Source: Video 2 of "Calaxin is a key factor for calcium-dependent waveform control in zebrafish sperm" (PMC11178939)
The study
Calaxin is a calcium-sensor protein associated with outer arm dynein, a motor of cilia and flagella. The authors compare zebrafish with normal, absent or altered Calaxin to ask which of its functions depend on calcium binding.

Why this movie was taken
It compares demembranated sperm (membrane removed with 0.5% NP-40) reactivated with 50 µM ATP + 50 µM ADP. Phase contrast, 100x objective, no fluorescent marker; zebrafish sperm have round heads, and for the waveform analysis sperm with the head fixed to the glass and the flagellum free were selected. Eight panels: columns are 0.1 mM EGTA (left, calcium chelated) and 0.1 mM CaCl2 (right). Rows from the top: WT; Tg WT (calaxin−/− carrying a normal calaxin transgene); Tg E130A (calaxin−/− carrying calaxin with one amino-acid change intended to abolish calcium binding); calaxin−/− (no Calaxin). Recorded at 100 frames per second; playback speed is not stated, and no clock or scale bar is visible.

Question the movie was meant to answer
How does the flagellar waveform compare between the two calcium conditions and among the four genotypes, along the length of the flagellum?

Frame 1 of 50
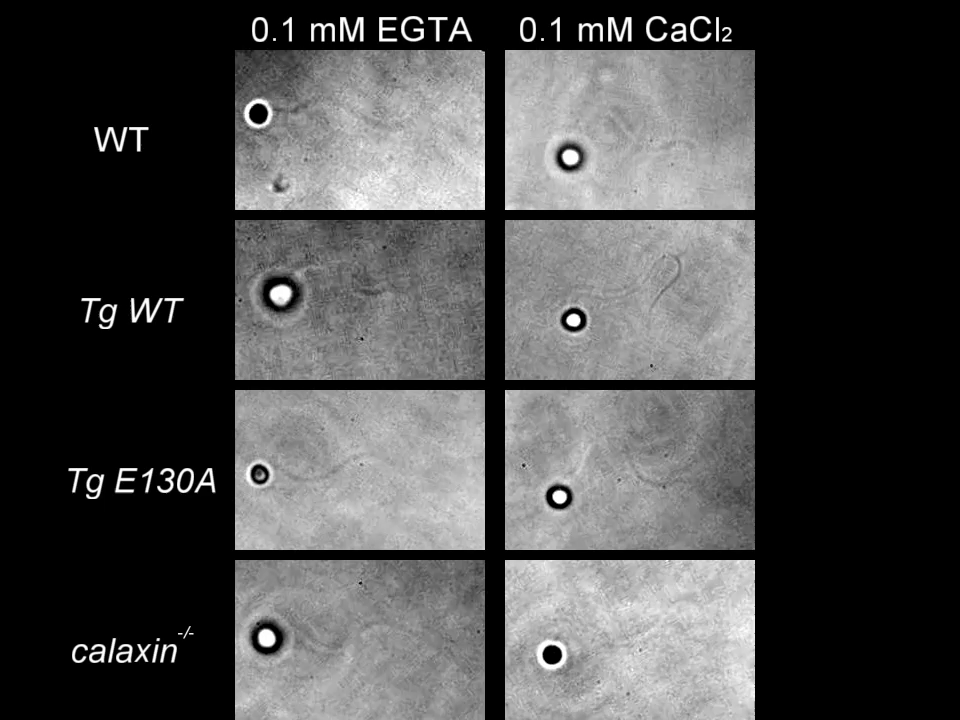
Each sperm is now a permeabilized motor: NP-40 has removed the membrane, so the surrounding buffer sets the axoneme's ATP, ADP and calcium. Along the 9+2 axoneme, dynein arms slide neighbouring doublet microtubules; structural links and alternating dynein activity convert that sliding into bends that normally travel toward the tip. Outer arm dyneins add power and speed. In earlier work, Calaxin helped anchor these arms in zebrafish and, in *Ciona* sperm, modulated them when calcium rose, sustaining asymmetric bending. The genotypes therefore separate two possible roles, holding the arms in place and sensing calcium, with E130A meant to remove only the second.

The round heads anchor the cells, and the flagella, thin and low in contrast, are only partly traceable. The Tg WT axoneme in calcium carries a tight hook far from its head, showing strong local curvature in the distal flagellum. The E130A axoneme in EGTA makes a shallower S-shaped curve, and the calaxin−/− axoneme in EGTA is also bent near its head. These shapes suggest active axonemes, but one instant could catch any phase of the beat, so it cannot yet show propagation, frequency or a calcium effect.

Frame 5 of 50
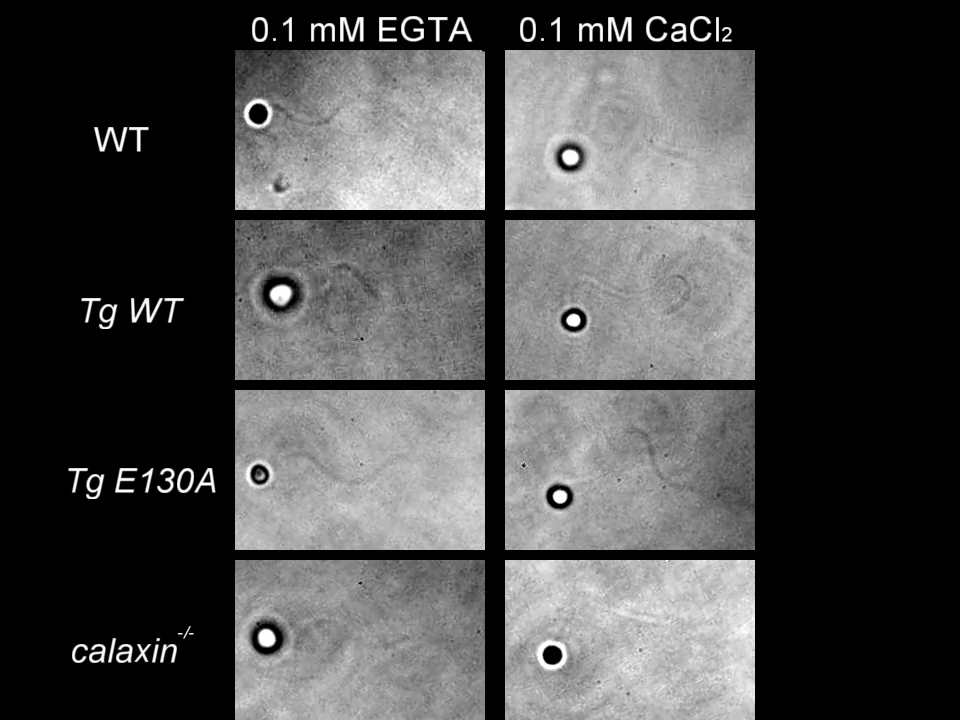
The axonemes are beating and pass bends toward the tip. In EGTA, the E130A flagellum carries its trough well away from the head while a bend of the opposite sense rises behind it. The WT flagellum in EGTA deepens a bend beside its head and moves it outward. Dynein-driven sliding is probably switching between opposing sides of the axoneme, starting new bends at the base as older ones advance. Neither E130A Calaxin nor calcium chelation therefore abolishes propagation.

Tg WT in EGTA builds a rounded arch, and calaxin−/− in EGTA reverses curvature near its head, so the axoneme without Calaxin is also active. In calcium, the Tg WT hook moves toward the tip as a smaller curl, WT raises a proximal arch, and E130A carries a tall arch outward as a steep S-shape. Calaxin−/− in calcium loses a small curl at its tip and lifts into a steep base with a long outer limb. All four calcium axonemes are thus active, but less than a full slow beat has been seen, so the shapes cannot yet be ranked.

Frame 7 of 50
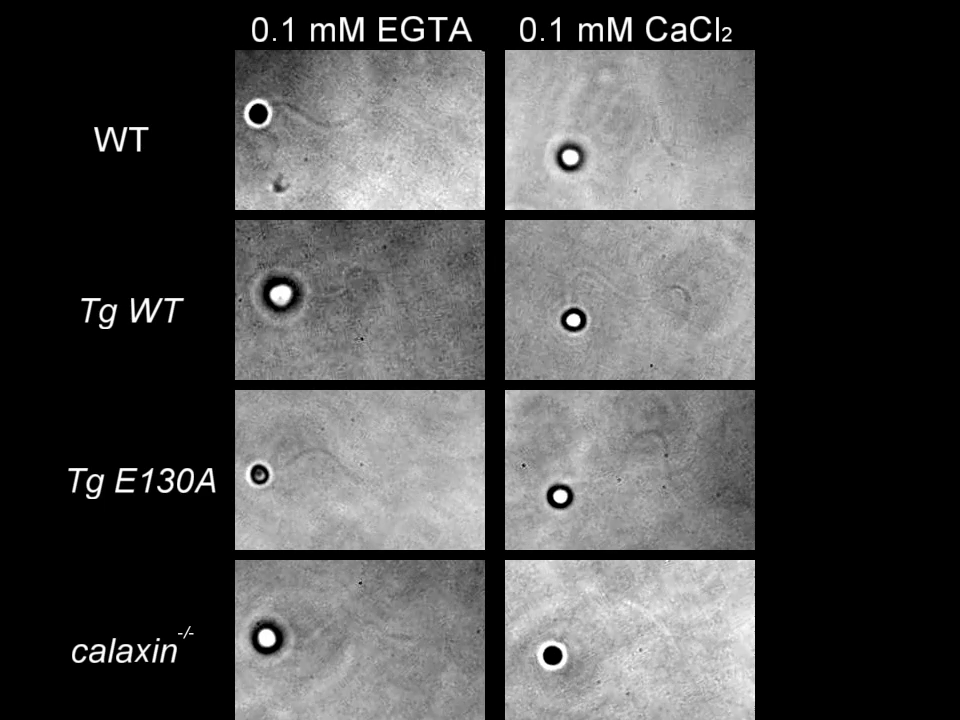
The axonemes keep bends moving outward while new ones of opposite sense form behind. In EGTA, WT carries its trough away from the head as a reverse bend arises at the base. Tg WT narrows its arch and adds a reverse bend next to the head, and the crest in E130A grows as its trough moves outward. The switch in active dynein side suggested earlier thus gains support in three genotypes.

In calcium, the distal curl of Tg WT shrinks while a proximal arch rounds up, so sliding in the two regions is at different phases. E130A turns its S-shape into a hook beyond mid-flagellum, and WT moves its arch outward above a steep distal limb. Calaxin−/− rounds its long outer limb into one broad, one-sided arch that takes in most of the flagellum. Tg WT also bends tightly in EGTA, in mid-flagellum, so tight curvature alone does not mark calcium. The hook in E130A could mean that calcium acts without Calaxin's calcium binding, but beat phase could also explain it.

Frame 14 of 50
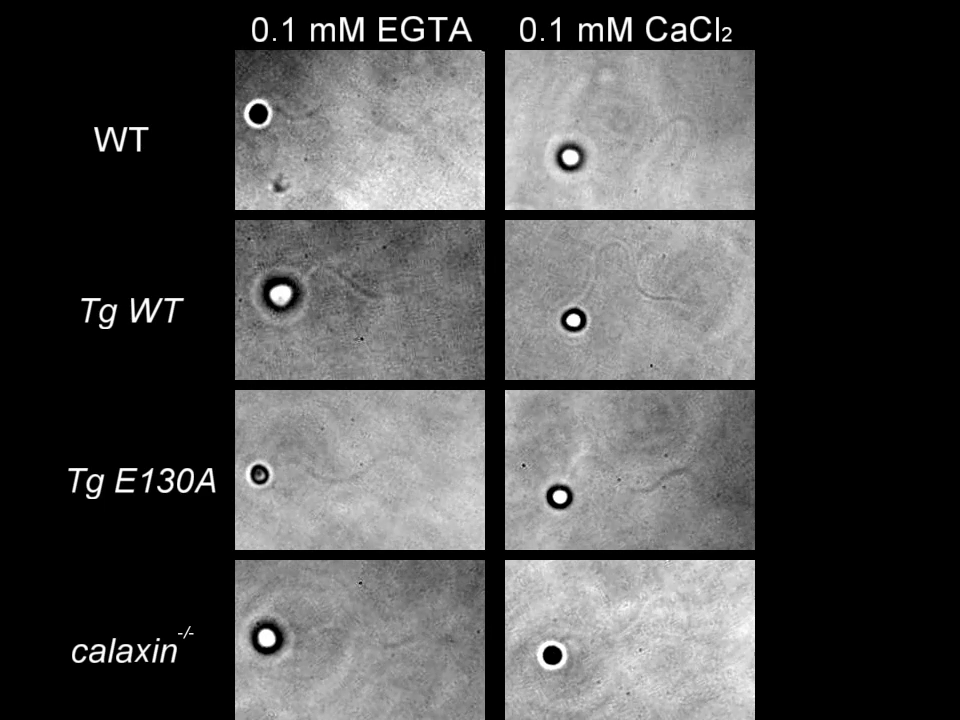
The axonemes in calcium now show one-sided bending most strongly where Calaxin is absent. Calaxin−/− closes its broad arch until the outer flagellum turns through nearly 290°, almost a ring, then tightens this coil nearer the tip while the shaft behind stays only gently bent the other way. Sliding on one side is probably outlasting the opposing switch in the outer flagellum. Calaxin is therefore not needed for strong distal bending in calcium.

The Tg WT axoneme in calcium loses its distal curl as its proximal arch becomes a tall, narrow loop that travels about a fifth of the flagellum outward, with a reverse bend beyond it. WT forms a narrow distal hook turning through about 165°, and E130A carries a hook of about 150° toward its tip as a new arch rises behind.

In EGTA, WT and Tg WT send one bend toward the tip and start the next of the same sense beside the head. If each movie frame is one recorded frame, these beats take roughly 0.11 s. E130A replaces its crest with a trough, so repeated side-switching does not require the mutated calcium site.

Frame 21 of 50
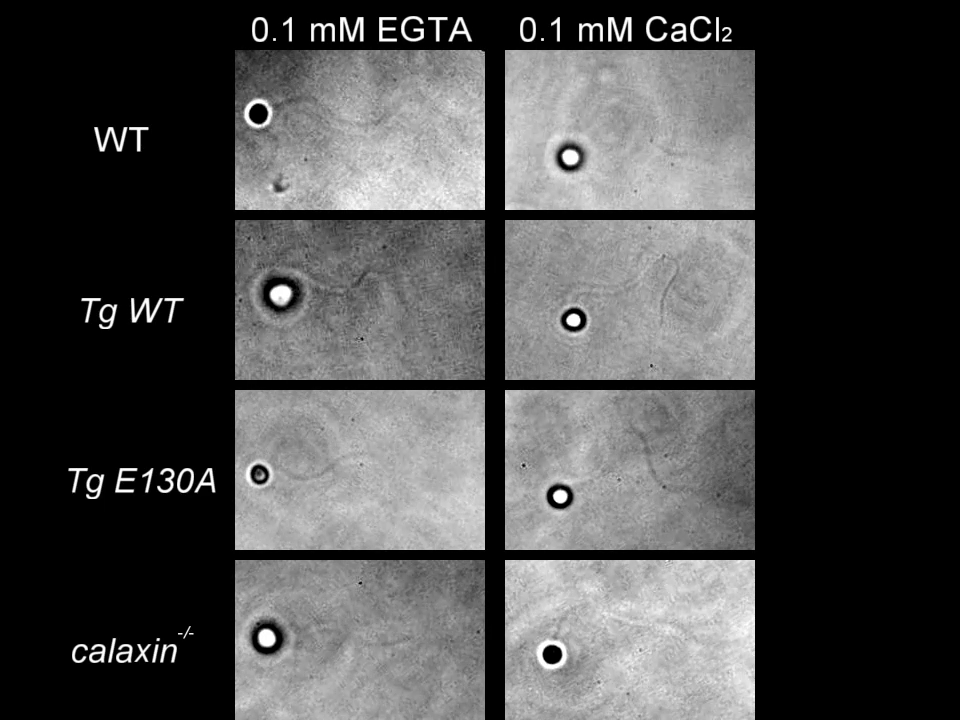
The axonemes keep propagating bends, and the Tg WT sperm in calcium passes its large loop outward as a narrow hook, turning through about 165°, while its flagellum flattens beside the head. Sliding thus builds a large bend and carries it distally with no loss of curvature. The hook approaches its shape at the start, suggesting a cycle of about 20 frames, against roughly 11 for Tg WT in EGTA. Calcium may prolong dynein activity on one side before the switch, although these are different cells.

In EGTA, WT moves a trough from beside its head to mid-flagellum as a crest grows behind it. Tg WT narrows its arch, moves it out and forms a reverse bend, and E130A starts a new trough near its head.

In calcium, WT runs its hook off the tip and raises a new proximal arch, and E130A swings into a tall arch with a steep distal limb. Calaxin−/− shrinks its coil toward the tip, which leaves a steep base and a long, gently curved outer flagellum. This gentle curve follows a tight coil in the same cell, so it is a phase of the beat rather than weak distal bending.

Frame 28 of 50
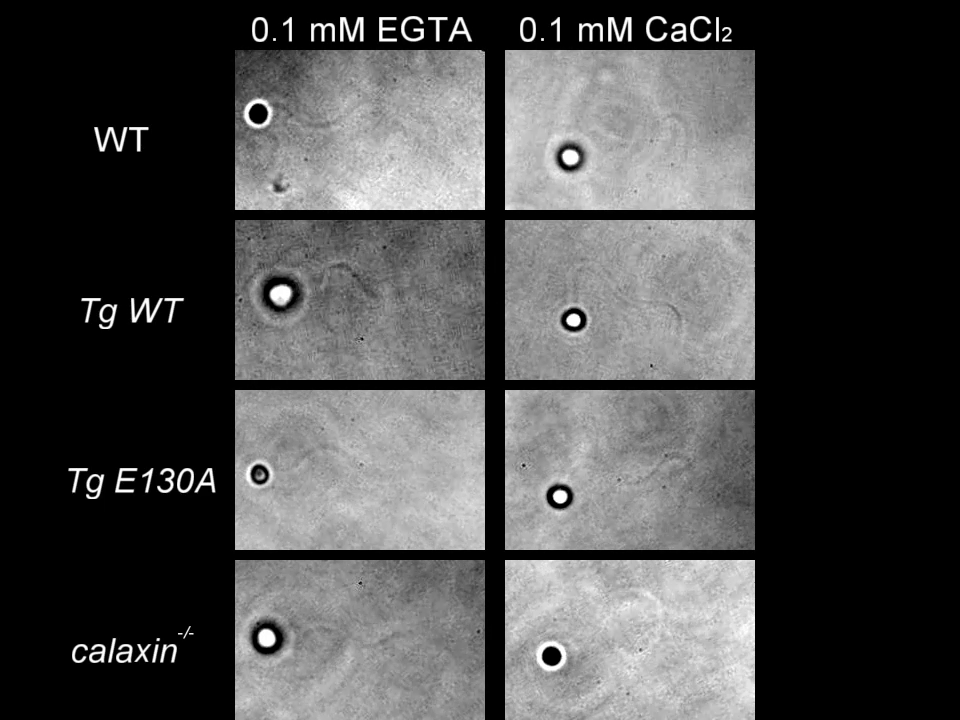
The axonemes repeat their beat cycles, strengthening the case for a slower rhythm in calcium. In EGTA, WT starts another trough beside its head about 11 frames after the last. Tg WT sends a trough outward, then raises a proximal arch with a reverse bend behind it. E130A replaces its trough with a crest, and calaxin−/− forms a clear S-wave, so alternating sliding continues without Calaxin.

In calcium, Tg WT carries its hook distally, where it shrinks as a proximal arch returns, a state seen about 20 frames earlier. E130A re-forms its hook after roughly 16 frames and WT its distal hook after roughly 15. Calaxin−/− again rounds its outer flagellum from a broad arch into an almost closed ring, close to its shape 18 frames ago. Slow switching therefore seems to need neither Calaxin's intact calcium site nor Calaxin itself, although each condition is a single cell.

The calaxin−/− ring is wider than the Tg WT curl, but it turns through a far larger angle. What this axoneme lacks is opposing curvature in its outer half, not bending.

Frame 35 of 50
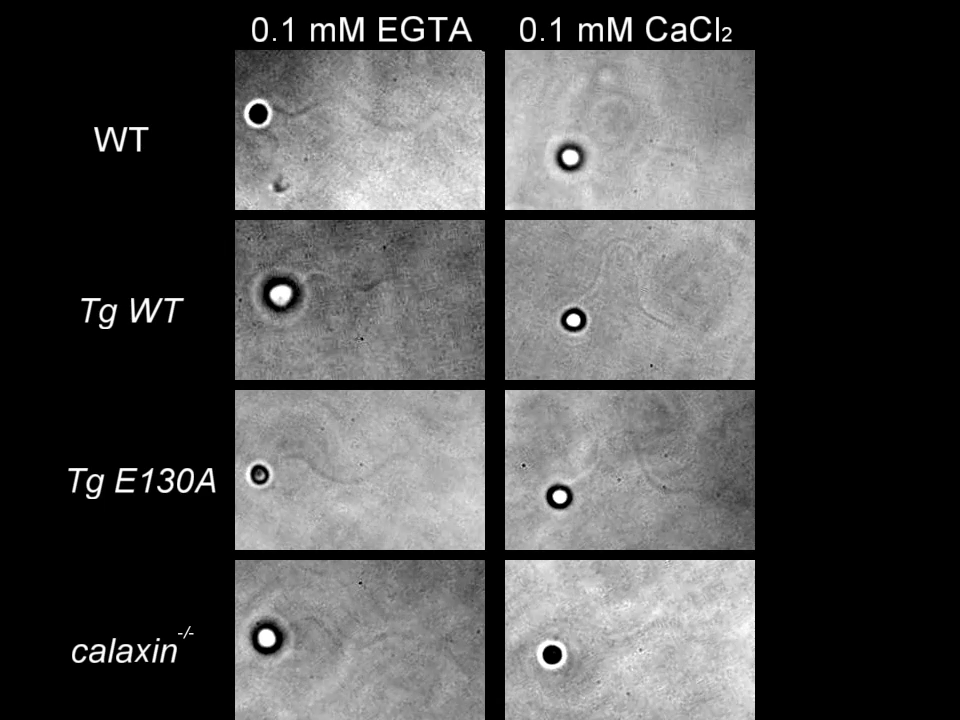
The axonemes keep switching dynein sides, and in calcium Tg WT, E130A and WT again show a large bend advancing from the head. Tg WT raises its proximal arch into a tall, narrow loop turning through about 165°, with shallow reverse bends on either side, nearly its state about 20 frames ago. The loop advances steadily, by about 3% of the flagellum per frame. E130A runs its hook toward the tip while a new arch forms a steep limb beside the head and a reverse bend beyond. WT replaces its distal hook with a proximal arch. Large bends in calcium therefore seem not to need the intact calcium site.

Calaxin−/− in calcium closes its outer flagellum into a full ring, about 330° of turn, then draws it into a smaller coil that moves toward the tip on a nearly straight shaft. The outer axoneme keeps bending to one side without Calaxin, so the lost function here may be limiting or reversing that bend.

In EGTA, WT and Tg WT send troughs outward while starting new bends at the base, and E130A forms a smooth S-wave. Calaxin−/− also keeps reversing curvature, so bend initiation still does not depend on Calaxin.

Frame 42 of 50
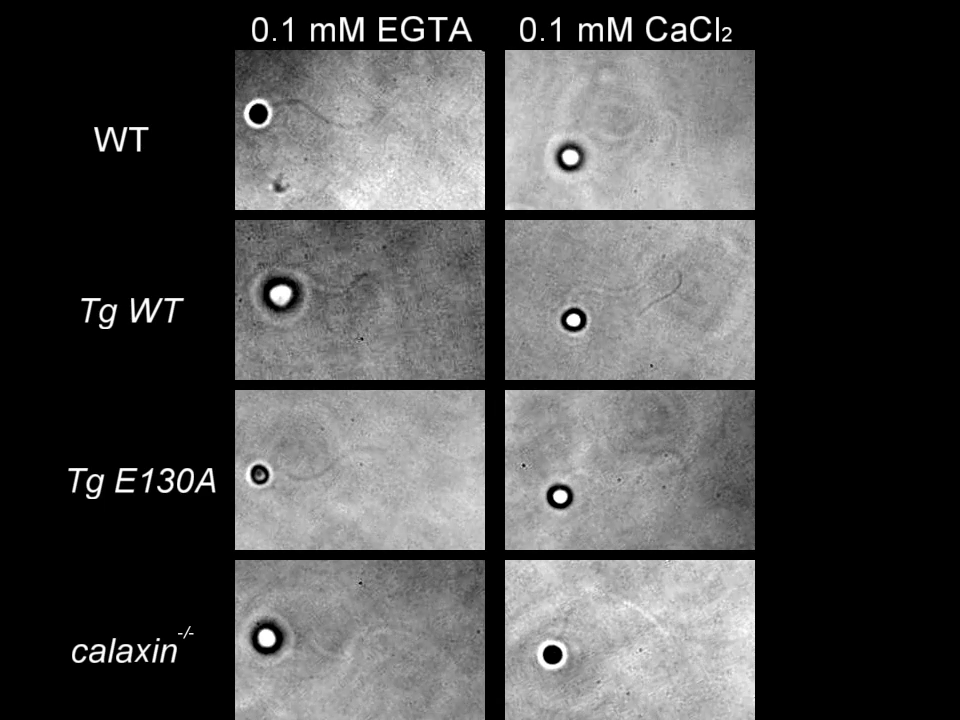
The axonemes in calcium carry their large bends toward the tip. Tg WT moves its tall loop outward at a steady pace, from just short of mid-flagellum to about two thirds of the way along, while the base flattens and a narrow hook remains. The bend grows slightly, from about 165° to 200°, so dyneins still add sliding to it as it travels. This matches its state about 20 frames ago. E130A likewise carries its arch outward into a distal hook, and WT turns its arch into one too, so this sequence seems not to need the intact calcium site.

Calaxin−/− in calcium runs its coil off the tip, extends into a long limb, then begins to round that limb into another broad arch, a state it passed about 18 frames earlier. It therefore shares the slow rhythm, and its gentle curve here is the start of a new one-sided bend.

In EGTA, WT carries a trough to mid-flagellum as a crest forms at its base. Tg WT, E130A and calaxin−/− replace proximal crests with troughs, indicating faster switching.

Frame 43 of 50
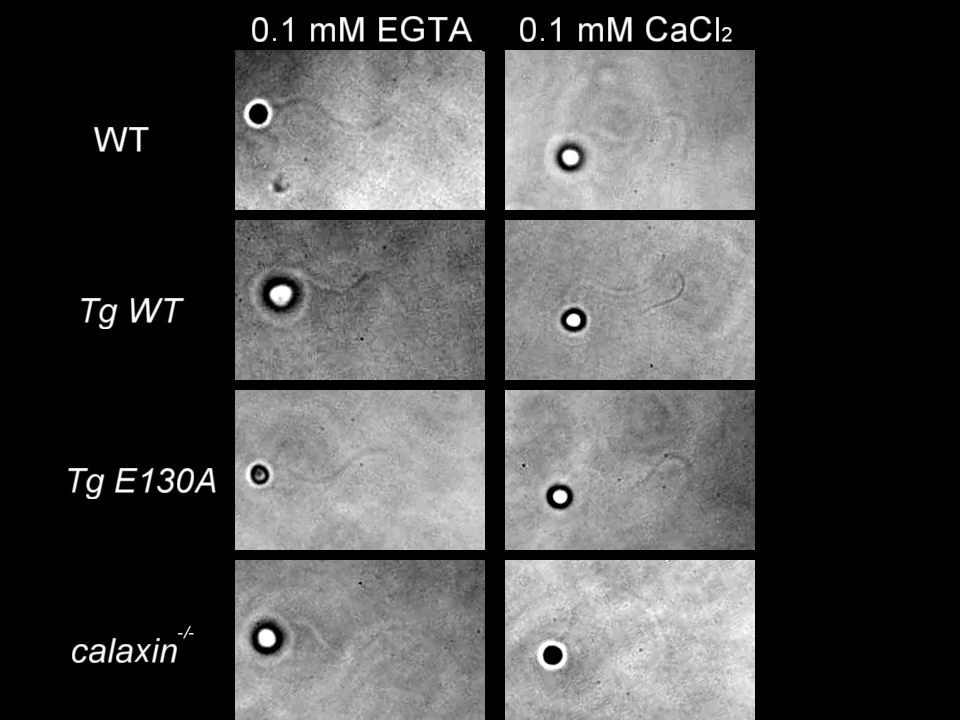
In calcium, the axonemes advance large one-sided bends by one step. Within one frame (10 ms if playback is frame-for-frame), the Tg WT hook shifts slightly outward, with a shallow bend of opposite sense behind it and a new bend of the hook's own sense starting beside the head. Three bends thus share one axoneme: the large distal one, the shallow reverse one and the next large one, so the switch at the base comes well before the old bend is spent. E130A carries a clear, rounded distal hook, and WT folds its outer flagellum into a narrow one. All three therefore form tight distal bends in calcium, including the one with the altered calcium site. Calaxin−/− rounds its outer flagellum a little further into its broad arch, with a steep base behind it.

In EGTA, WT, Tg WT and E130A advance shallower S-waves by a small step. Calaxin−/− moves its trough outward as the crest behind it, just started beside the head, lengthens into a descending limb, an ordinary step of propagation.

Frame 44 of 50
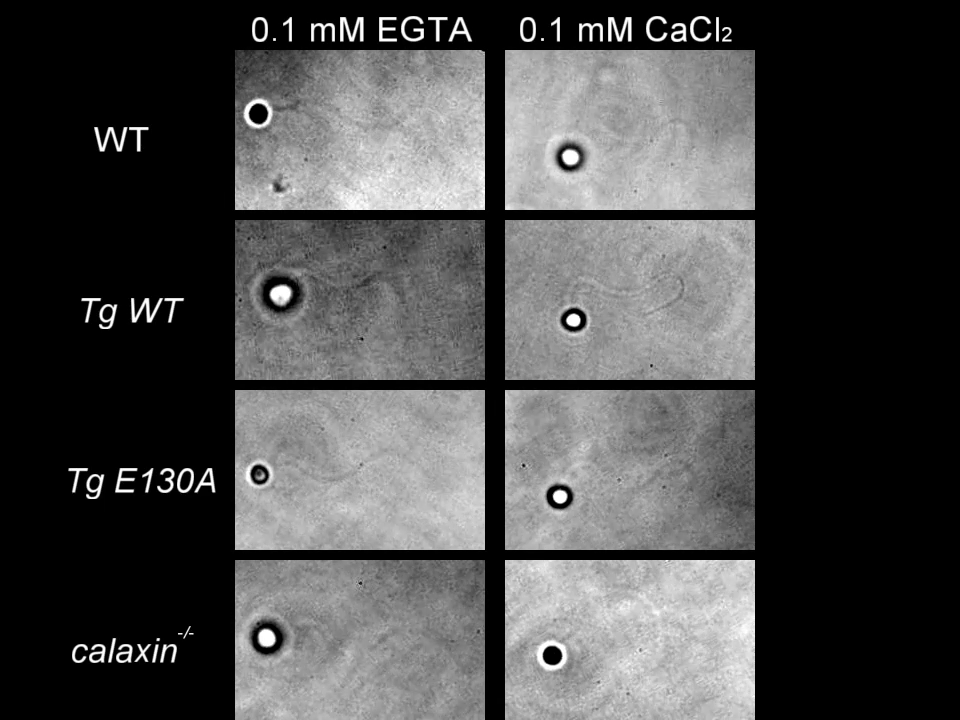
The axonemes continue their beats through this step, each moving its bends slightly outward. In calcium, Tg WT shortens the limb beyond its hook as the bend travels toward the tip, and the new bend beside its head grows. Strong distal curvature and a starting proximal bend therefore coexist on one flagellum, as expected if sliding switches at the base before the distal bend is spent. E130A carries its distal hook closer to the tip while a small proximal arch rises, and WT keeps its narrow hook with a shallow reverse bend behind. Calaxin−/− draws its broad arch further round, so nearly its whole outer half now bends to one side.

In EGTA, WT starts a small trough beside its head as the older one moves out, and E130A moves its trough outward with a crest beginning behind it. Calaxin−/− moves its proximal crest outward too, so both keep alternating. The Tg WT field in EGTA begins to darken, but its flagellum keeps its wave, so this is a lighting change and not a response of the cell.

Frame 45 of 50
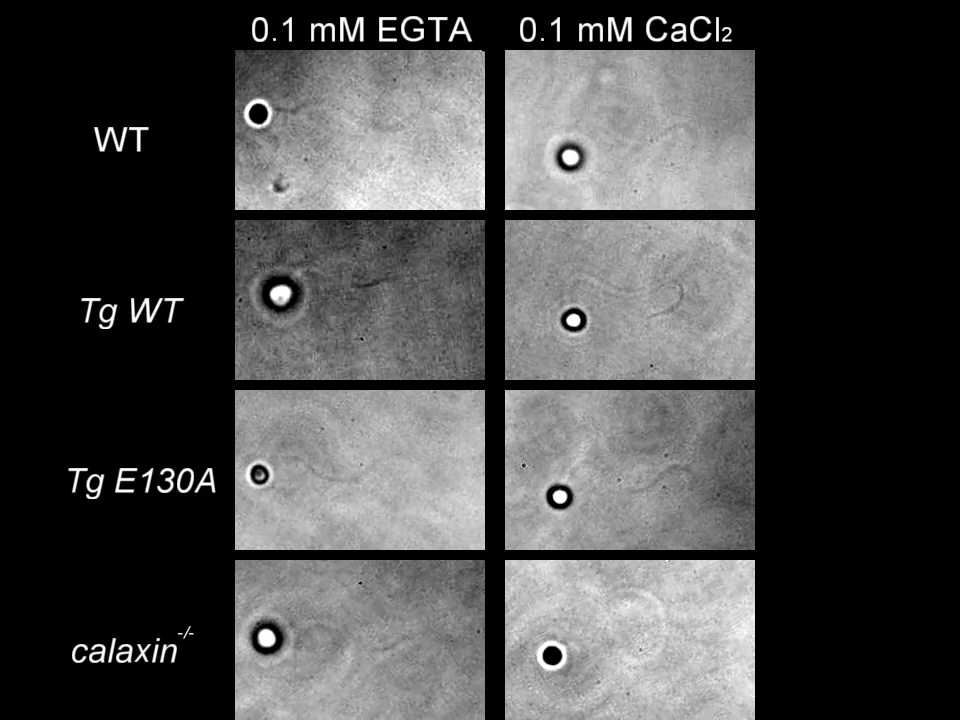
The axonemes keep propagating, and in calcium the large bends move nearer the tip. The Tg WT hook, turning through about 210°, is now centred about three quarters of the way along its flagellum, and its free limb is shorter than a frame ago. Behind it, the shallow opposite bend and a growing proximal arch follow in order. Sliding is therefore still moving the old bend while it builds the next. WT lowers its hook toward the tip and raises a proximal arch, and E130A does the same.

Calaxin−/− in calcium curls its outer flagellum into a C-shape, rounder and wider than the Tg WT hook and involving more of the flagellum. It resembles its shape 17 or 18 frames ago, so this axoneme repeats the slow rhythm without Calaxin.

In EGTA, calaxin−/− has a crest near its head and a trough farther out, an S-wave. Tg WT starts a new proximal crest as its trough moves outward, and WT deepens the small trough at its base. Even, alternating bends thus persist in these EGTA axonemes, including the one without Calaxin.

